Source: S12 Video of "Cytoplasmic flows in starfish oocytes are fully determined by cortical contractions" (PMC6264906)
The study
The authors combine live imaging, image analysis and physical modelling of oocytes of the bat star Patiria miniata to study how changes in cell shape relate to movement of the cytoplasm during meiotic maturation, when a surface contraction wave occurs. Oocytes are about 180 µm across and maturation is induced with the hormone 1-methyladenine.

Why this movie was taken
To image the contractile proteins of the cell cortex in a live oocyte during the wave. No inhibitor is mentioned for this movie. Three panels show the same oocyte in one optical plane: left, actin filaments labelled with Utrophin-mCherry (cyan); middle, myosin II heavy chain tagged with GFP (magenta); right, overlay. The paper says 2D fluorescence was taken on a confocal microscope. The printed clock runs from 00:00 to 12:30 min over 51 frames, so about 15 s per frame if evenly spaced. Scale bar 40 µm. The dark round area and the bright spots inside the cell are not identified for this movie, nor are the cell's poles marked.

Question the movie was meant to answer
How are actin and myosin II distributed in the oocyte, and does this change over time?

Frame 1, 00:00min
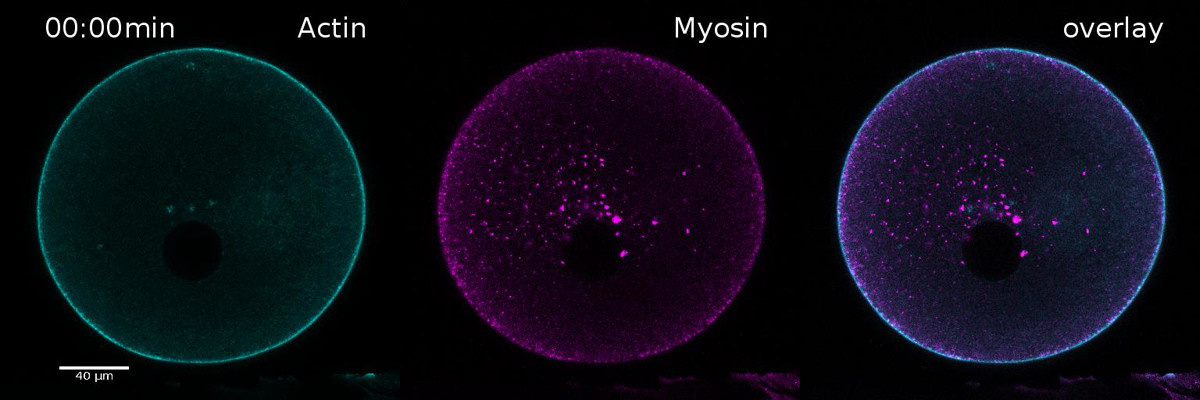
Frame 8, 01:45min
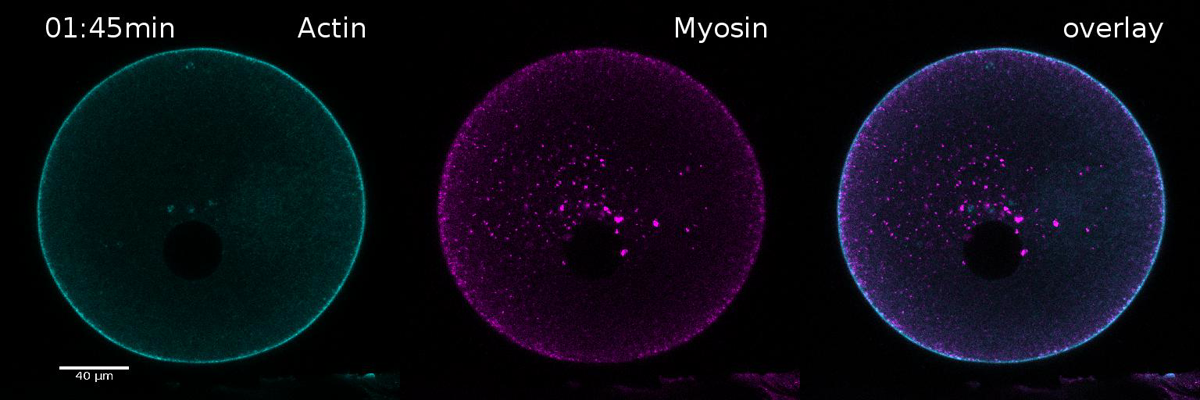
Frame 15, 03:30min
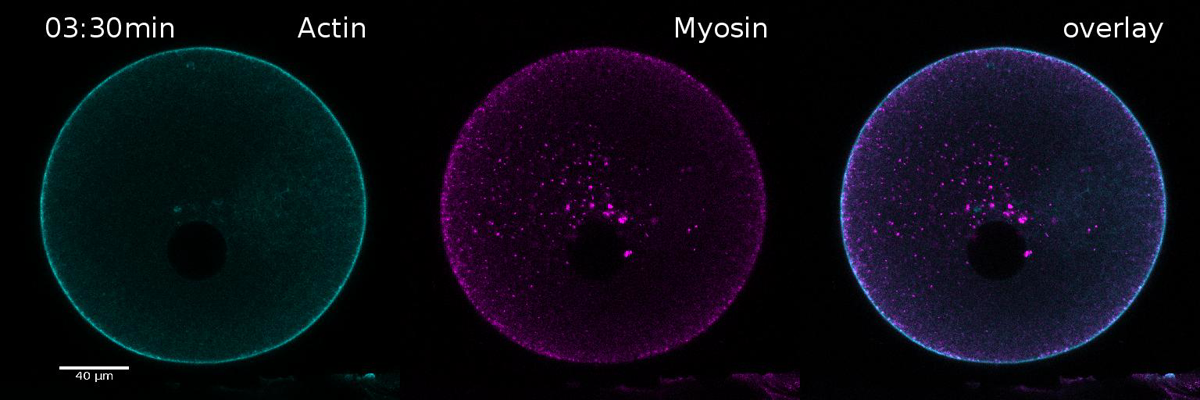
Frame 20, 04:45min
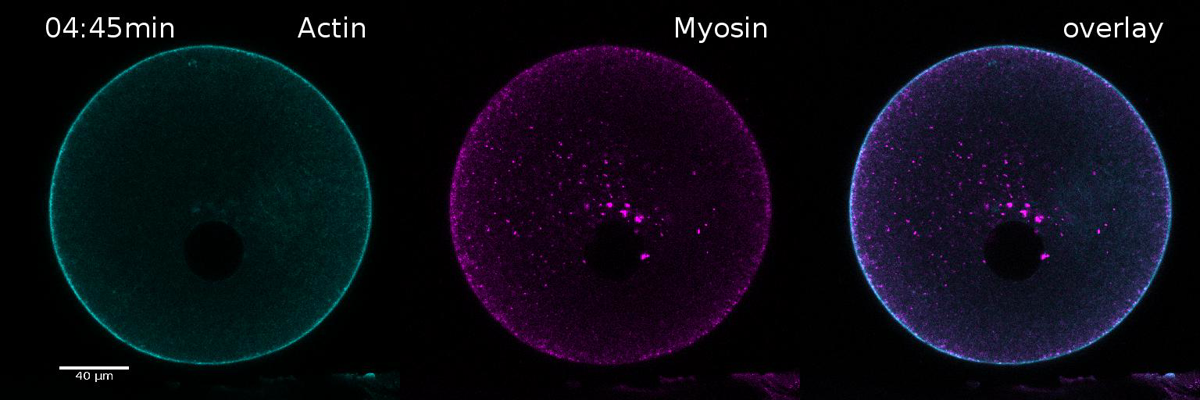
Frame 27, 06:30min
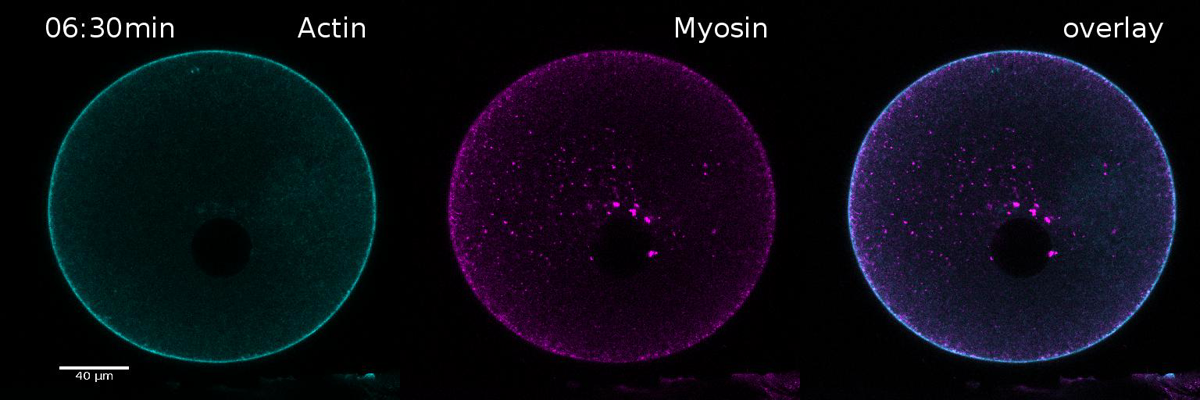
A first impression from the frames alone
The clump pattern, including a clump that left the plane, reassembles almost exactly when the flow reverses. Seen: a large clump in the haze half fades from about 03:00, is absent or faint through 06:30, and reappears near 06:45. By 07:15-07:30 the arrangement of at least four haze-side clumps and the clumps beside the dark body closely matches that at 00:00, although the interior had moved more than 10 µm away and come back. Inference: the cytoplasm retraces its path in three dimensions with little mixing, as expected for viscous flow set only by boundary shape. This also counters the reading that late-appearing spots are newly assembled. Elastic recoil of a cytoplasmic gel would also restore the pattern, so the movie does not separate the two.

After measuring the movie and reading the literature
Starfish egg contents briefly return near starting places
In one starfish oocyte, a contraction wave carries the contents about 17 micrometres one way and then back, and at the moment the cell outline regains its starting shape most of the tracked contents are within about 3 micrometres of where they began, although they return by a slightly different route and are then carried on past that point.

What cannot be tested comes first. There are no z-stacks, no passive beads, no cortex-freezing experiment and no second usable movie, so return in depth and viscous versus elastic behaviour stay open. Everything here is one cell and one return event.

As the contraction wave starts, the contents move right, turn round near 06:00 and sweep left. At 07:30 they are near where they began. Similarity of the interior pattern to frame 1 falls from 0.78 to about 0.23, climbs to 0.60 at frame 31 and collapses again. Of 76 tracked patches, 71 travel more than 10 µm and 68 end within 20% of their excursion from home; the median residual is 1.6 µm after 17.6 µm. Of 106 spots, 65 have a partner, against about 10% by chance. 'Almost exactly' is too strong: in the haze half only 4 of 13 spots match, and one clump is clear only on the return.

The simplest cause, inferred, is that the contents follow the surface. The outline regains its frame-1 position in the same frame, to 1.1 px. The interior does not rest there: the dark body, probably an injected oil droplet, moves at its fastest, about 18 µm/min, and goes on some 22 µm left. Free recoil of a stretched gel would slow down at that point. A gel dragged by the surface still fits.

Two parts of the reader's interpretation fail. The contents do not retrace their path: tracks are open loops, positive in 29 of 34 patches on one side and negative in 17 of 18 on the other, and outward and return patterns differ. And the vanishing clump is weak evidence for depth. It fades at frames 14-15 and returns at 27-28, and those are the two largest steps within frames 1-31 in debris outside the cell. A focus shift is likely involved, though the clump's brightness follows body position equally well and compression could also contribute. Its persistent smudge argues against disassembly of this one clump; it says nothing about other late spots.

The source paper already makes the main point: simulated tracers loop and mostly end near their start in Fig 8A, so the wave does not mix the cytoplasm. Fig 7 tests flow, not return. What is left is a modest one-cell illustration with real markers. Searches found no other starfish report.

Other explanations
1. Focus step switches clump A off and on; contributes with likelihood about 55%. For: debris change at both transitions, the two label channels agreeing at r=0.91; several spots change together at 27->28 (4 bright lost, 5 gained; similarity to frames 1-10 rises 0.078). Against: A correlates as well with body position (r=-0.81) as with the debris index (r=-0.75); debris also drifts gradually and sharpness shows no clear step; video compression or moved debris could mimic a step. It cannot explain the lateral return of 68 of 76 tiles.

2. Free elastic recoil of a cytoplasmic gel; about 7%. Against: peak speed at the 'rest' position and large overshoot. A gel dragged by the boundary is NOT excluded: under the same small boundary displacement it gives nearly the same motion (established mechanics).

3. Clump A disassembles and a new one forms; about 5%. Against: persistent smudge, return within about 2 px of the old place. This is one clump and does not exclude new assembly of others, such as the (290,208) clump.

4. Repeated or spliced frames; under 1%. All neighbouring frames differ.

5. Chance matching of many dots; under 1% for the whole interior (61% versus 10% shifted control).

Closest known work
Nearest: PMC6264906 (source, opened). Same wave, same claim of return without mixing, same looped trajectories, from simulated tracers. Left as new: only that real labelled clumps in one cell show it, with a measured residual.
PMC5636809 (opened by keyword; abstract from search): same wave, cortical mechanism; 'flow' hits were only in the reference list.
PMC10645513 (opened by keyword): models cortex-driven flow in elongated cells, cites the source for starfish; passages read give no measured return.
PMC10866705 (abstract only): ascidian oocytes, cortical flows reorganise the cytoplasm.
No other starfish report of this turned up in seven searches.

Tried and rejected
Texture return in S3, S6 and S9: no power.
Automatic tracks of the faint upper-right and late clumps jumped; not used numerically.
Outline on even frames has a constant offset of about 2.4 px, probably the printed clock; only odd frames compared.
Sideways drift of debris: none above about 0.6 px.
Debris sharpness as a focus measure: no clear step.
Repeated frames: none.

